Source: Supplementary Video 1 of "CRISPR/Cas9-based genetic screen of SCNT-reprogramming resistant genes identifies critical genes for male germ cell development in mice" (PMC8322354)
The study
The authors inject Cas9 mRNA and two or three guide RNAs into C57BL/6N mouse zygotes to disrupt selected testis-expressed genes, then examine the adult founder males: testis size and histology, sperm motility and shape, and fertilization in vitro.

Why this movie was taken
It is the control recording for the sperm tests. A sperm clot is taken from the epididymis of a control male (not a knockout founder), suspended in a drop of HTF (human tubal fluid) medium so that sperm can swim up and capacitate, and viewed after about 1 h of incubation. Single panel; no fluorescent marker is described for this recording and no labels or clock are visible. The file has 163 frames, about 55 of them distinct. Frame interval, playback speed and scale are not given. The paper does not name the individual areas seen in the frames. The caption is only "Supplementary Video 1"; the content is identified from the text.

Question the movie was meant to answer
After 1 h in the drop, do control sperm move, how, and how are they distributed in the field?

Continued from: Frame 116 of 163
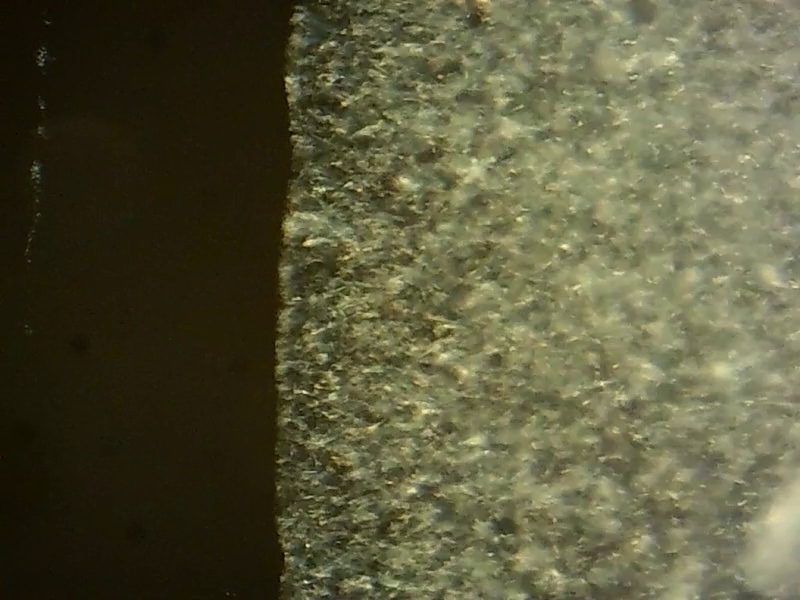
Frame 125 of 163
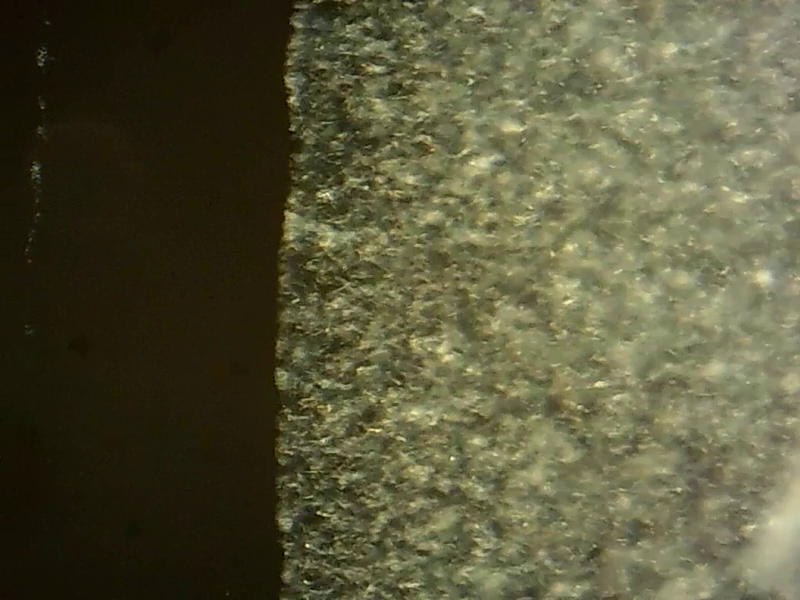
The control sperm keep swimming and mixing at about the same intensity, and the population makes no net move. The fine pattern of cells is again remade while the border and outside debris hold, so most flagella are probably still driving their cells.

In the middle of the crowd, a pale cluster keeps its identity through the interval, shifting only slightly while its outline and the surrounding fine pattern change; a dark gap accompanies it in the last views. It was already traceable in earlier views, which is longer than most pale patches last here, so slow or loosely adhering sperm are plausible, although long-lived crowding or a layer at another depth could look similar.

Near the border, the bright comb-like cluster slows and settles, as if it had lodged on the dish or against neighbours.

Of the two pale spots deeper in, one persists but the other becomes hard to distinguish, so the fading one may have been longer-lasting crowding, or may have left focus. The pale patch on the border stays bright and becomes more diffuse without growing steadily, so sperm are probably still passing through and around it.

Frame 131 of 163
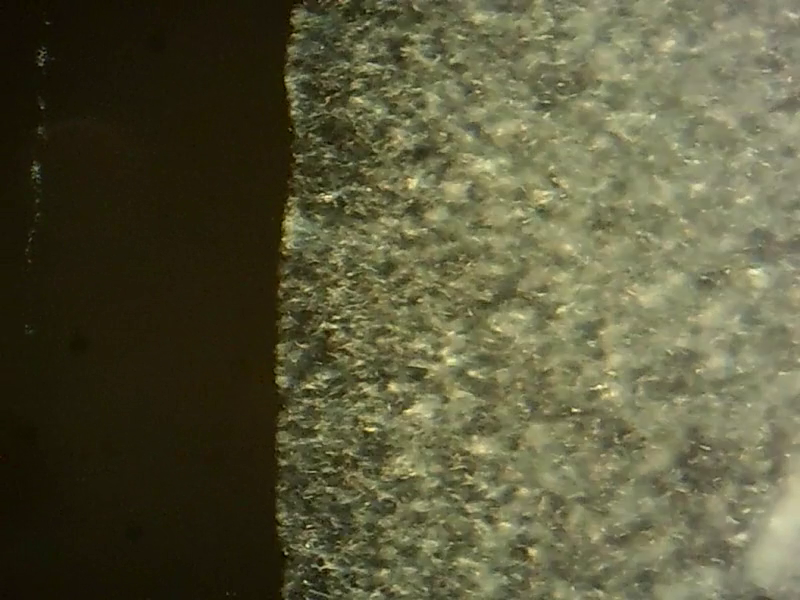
The control sperm keep swimming and trading neighbours at about the same intensity, and the population makes no net move. The fine pattern is again remade at each view while the border and outside debris hold, so there is still no sign of failing flagella.

The pale cluster in the middle of the crowd stays near its place as its texture is reworked, while the dark gap beside it is no longer distinct. Another pale patch appears nearby and lasts two views. Both fit local crowding that outlives any one arrangement of cells, though slow clumps or another focal layer could look similar.

Deeper in, the remaining pale spot stays close to its position. The bright cluster near the border, having slid there, now stays put and changes from a thin streak to a flared shape. A few sperm newly stuck by the head with tails still bending would do this; mouse sperm are known to attach transiently to surfaces (PMC4354980), but struck debris would look alike. The pale patch on the border narrows toward the edge, so this build-up is beginning to disperse.

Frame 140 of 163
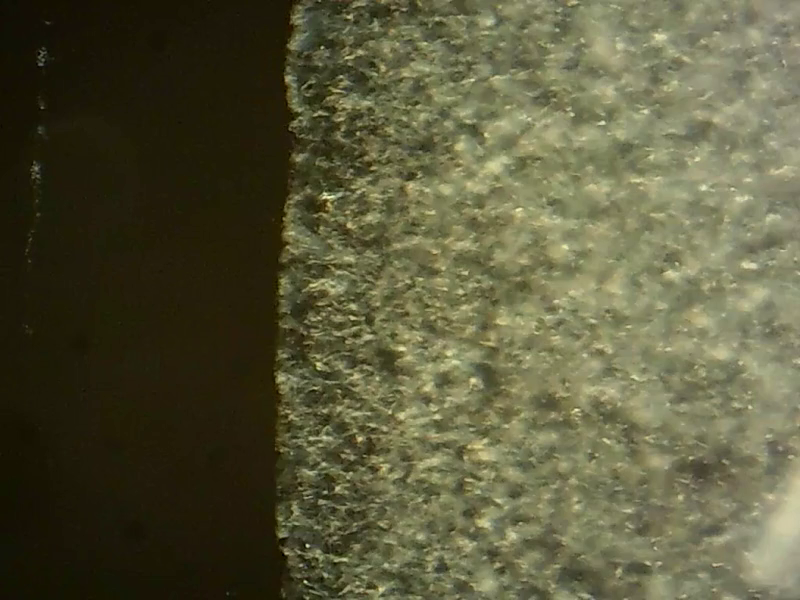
The control sperm keep swimming and trading neighbours at about the same intensity, and the population still makes no net move. Their fine pattern is remade at each view while the border and outside debris hold. The pale cluster in the middle of the crowd stretches into a looser, slanting band but can still be followed, slightly farther inward, and two small dark gaps stand out in the crowd by the latest view. The cells in the cluster may be spreading apart slowly; a clump changing focus could look similar.

Deeper in, near the probable remaining clot, a dark patch lasts through all views while its outline tightens. It may be a slow-changing area with fewer sperm, but its persistence also allows a shadow or a feature at another depth.

The lodged bright cluster near the border stays put and changes from a compact spot to a branched shape, again compatible with sperm held by the head or with struck debris. The pale patch on the border dims and spreads, so the sperm that had built up there are dispersing.

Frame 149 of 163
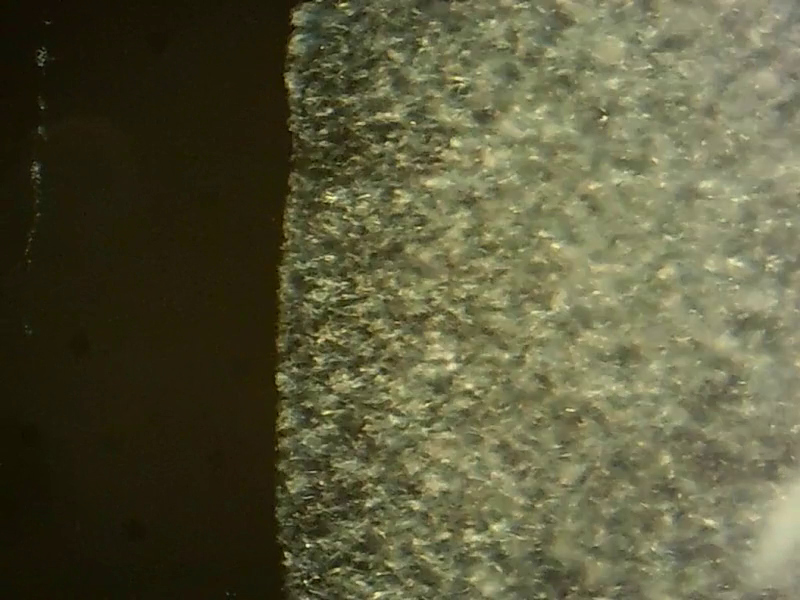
The control sperm keep swimming and trading neighbours at about the same intensity, with no net move of the population. Their fine pattern is remade at each view while the border and outside debris hold, so flagellar activity still shows no visible decline.

The two small dark gaps in the middle of the crowd lose their identity within a view or two, as expected if sperm move into them. The dark patch near the probable clot lasts into the next view, then breaks up into a looser, uneven dark area. That weakens my suggestion of a fixed shadow and favours a sparse region that mixing cells slowly erode, although a layer leaving focus could look similar.

The stationary bright point deeper in shrinks from a branched shape to a short streak at almost the same place, still compatible with a tethered sperm or struck debris. The pale patch on the border keeps its edge spots without growing, so sperm are not visibly accumulating there.

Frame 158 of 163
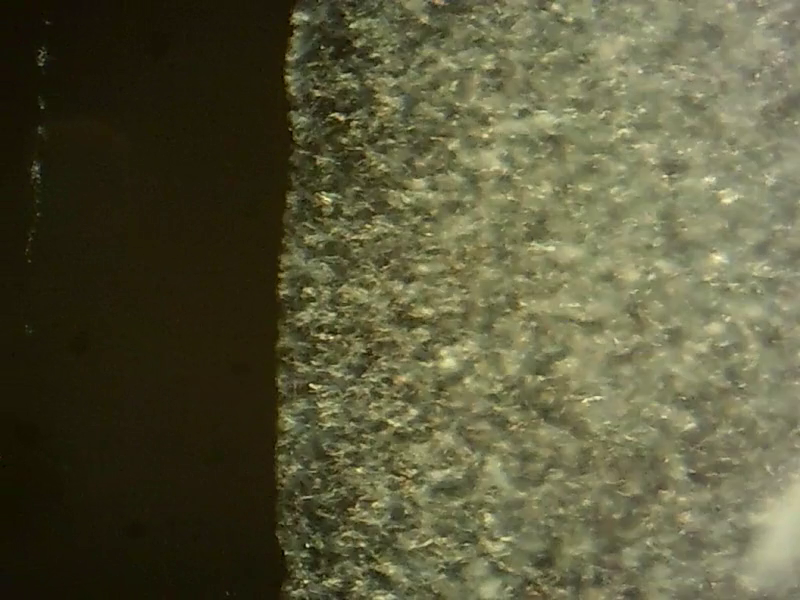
The control sperm keep swimming and trading neighbours to nearly the end of the recording, with no visible decline in activity and no net move of the population. Their fine pattern is again remade at each view while the border and outside debris hold, so the flagella are probably still well supplied with ATP.

In the middle of the crowd, a pale cluster keeps nearly the same place through all views and tightens from a loose patch into a compact bright spot as the texture around it changes. Crowding alone should loosen as cells mix, so a small group of adhering or slow sperm is plausible, though a clump entering focus would look similar. Deeper in, the long-lasting pale spot also persists, while a small dark gap near the probable clot is gone by the next view.

For the baseline, these sperm show vigorous, widespread motility without a fast stream or swirl. Sperm built up at two places on the border for a while, and both patches have since dispersed. A few clusters stay together and drift, and a minority of specks on the dish never move. Progressive speed, hyperactivation and capacitation remain unread.

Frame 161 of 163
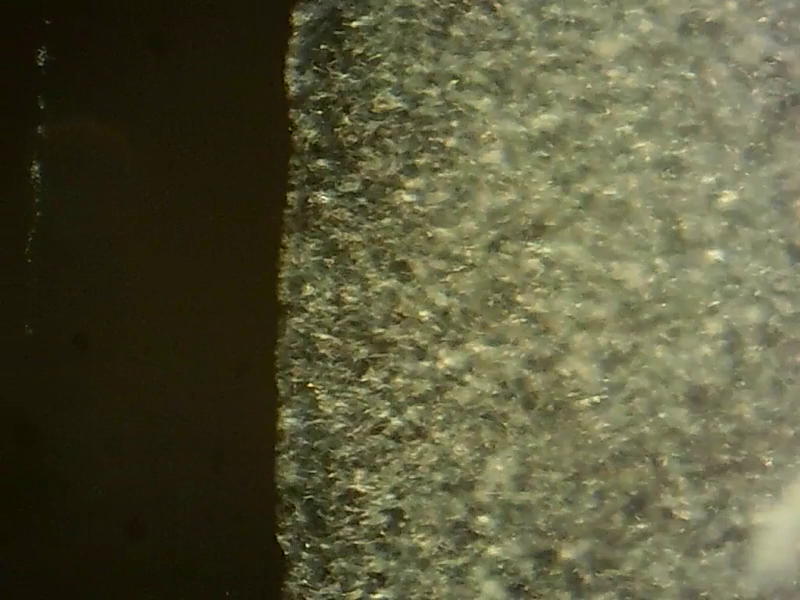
The control sperm keep swimming and trading neighbours into the last frames, with no visible slowing and no net move of the population. Their fine pattern is again remade from near the border to deep in the crowd, while the border and outside debris hold, so flagellar activity has probably been sustained throughout the recording.

In the middle of the crowd, the compact bright cluster loosens into a dimmer, uneven pale patch around a small bright point at nearly the same place. This weakens my suggestion of firmly adhering sperm: cells may have crowded together and then spread, though a small clump leaving focus would look similar.

The lodged bright cluster near the border shortens from a streak into a spot with a thin extension, again compatible with sperm held by the head and bending their tails, or with struck debris. The long-lasting pale spot deep in the crowd also persists, but over the whole recording it has drifted by about its own width or more, so it is a slow-moving clump or layer rather than a fixed one. Slow clusters and a few stuck cells thus sit within an otherwise motile population.

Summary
Mouse sperm leave the epididymis quiescent; in HTF medium, dynein in the flagellum burns ATP to bend the tail and drive swimming. From other work, bicarbonate and calcium raise cAMP and speed the beat during capacitation. At frame 1, after about an hour, control sperm already fill the medium up to a sharp border, probably the drop edge. From frame 3 to frame 161, their fine pattern is remade at every distinct view while the border and outside debris hold still, so local movement is vigorous, probably flagellar, and as fast at the end as at the start. The population neither advances nor retreats. Larger structure changes more slowly: dark gaps fade over two or three views and pale patches last longer. Sperm, or loose clumps, build up at two places on the border and disperse: one patch slides along the edge, peaking near frames 36 and 72, and another peaks at frames 107–119. A few bright clusters keep their identity and drift, while a minority of specks on the dish never move. The probable remaining clot shows no clear shrinkage. Real elapsed time is unknown.

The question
The movie answers partly. Control sperm do move: the turnover against fixed landmarks is hard to explain by stage drift or smooth flow, and it does not weaken through frames 9, 86 and 161. They are distributed densely throughout the medium, with almost none beyond the border, and form no fast stream, swirl or continuous rim, only local, temporary patches at the edge. Some cells or debris are immotile: about thirty specks just inside the border stay exactly in place, and more could be hidden under the thicker crowd. How the sperm swim is not resolved. Overlap prevents following single cells, so progressive speed, motile fraction, beat shape and hyperactivation cannot be read, and capacitation is not tested. The spread was complete before recording, so swim-up itself is not shown.

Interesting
1. More than four-fifths of the streaks lie within 30° of the line across the border, in the middle of the crowd as well as near the edge, in every view. Stationary specks here share the bias, as do most stationary cells in the study's second, sparser recording, so side-lighting is a likelier cause than swimming toward or away from the edge; alignment of cells on the dish is also possible. Confidence is moderate. Rotating the light would separate these.

2. Some bright points keep their identity but travel. One near the border shifts inward and back, slides along the edge (frames 86–116), then settles by frame 122 while its outline keeps changing; one deep in the crowd drifts about five times its own width (frames 1–69). They may be a few sperm stuck together, since head-to-head agglutination is known in many mammals (PMC7463926), or debris pushed by neighbours. Confidence is high for the travel, low for the cause. High magnification with a DNA dye would identify heads, and immobilizing the surrounding sperm would show whether the points still move.

3. Pale or dark patches outlast the fine pattern. Four-fifths of the strongest dark gaps survive to the next view but only about a fifth last three views, while single-cell texture is mostly gone after one. Local density probably relaxes more slowly than single sperm exchange places, as expected of a crowded swimming suspension; clumps or other focal layers remain possible. Confidence is high for persistence, low for cause. Sparse labelling in a thin chamber, at several sperm densities, would test it.

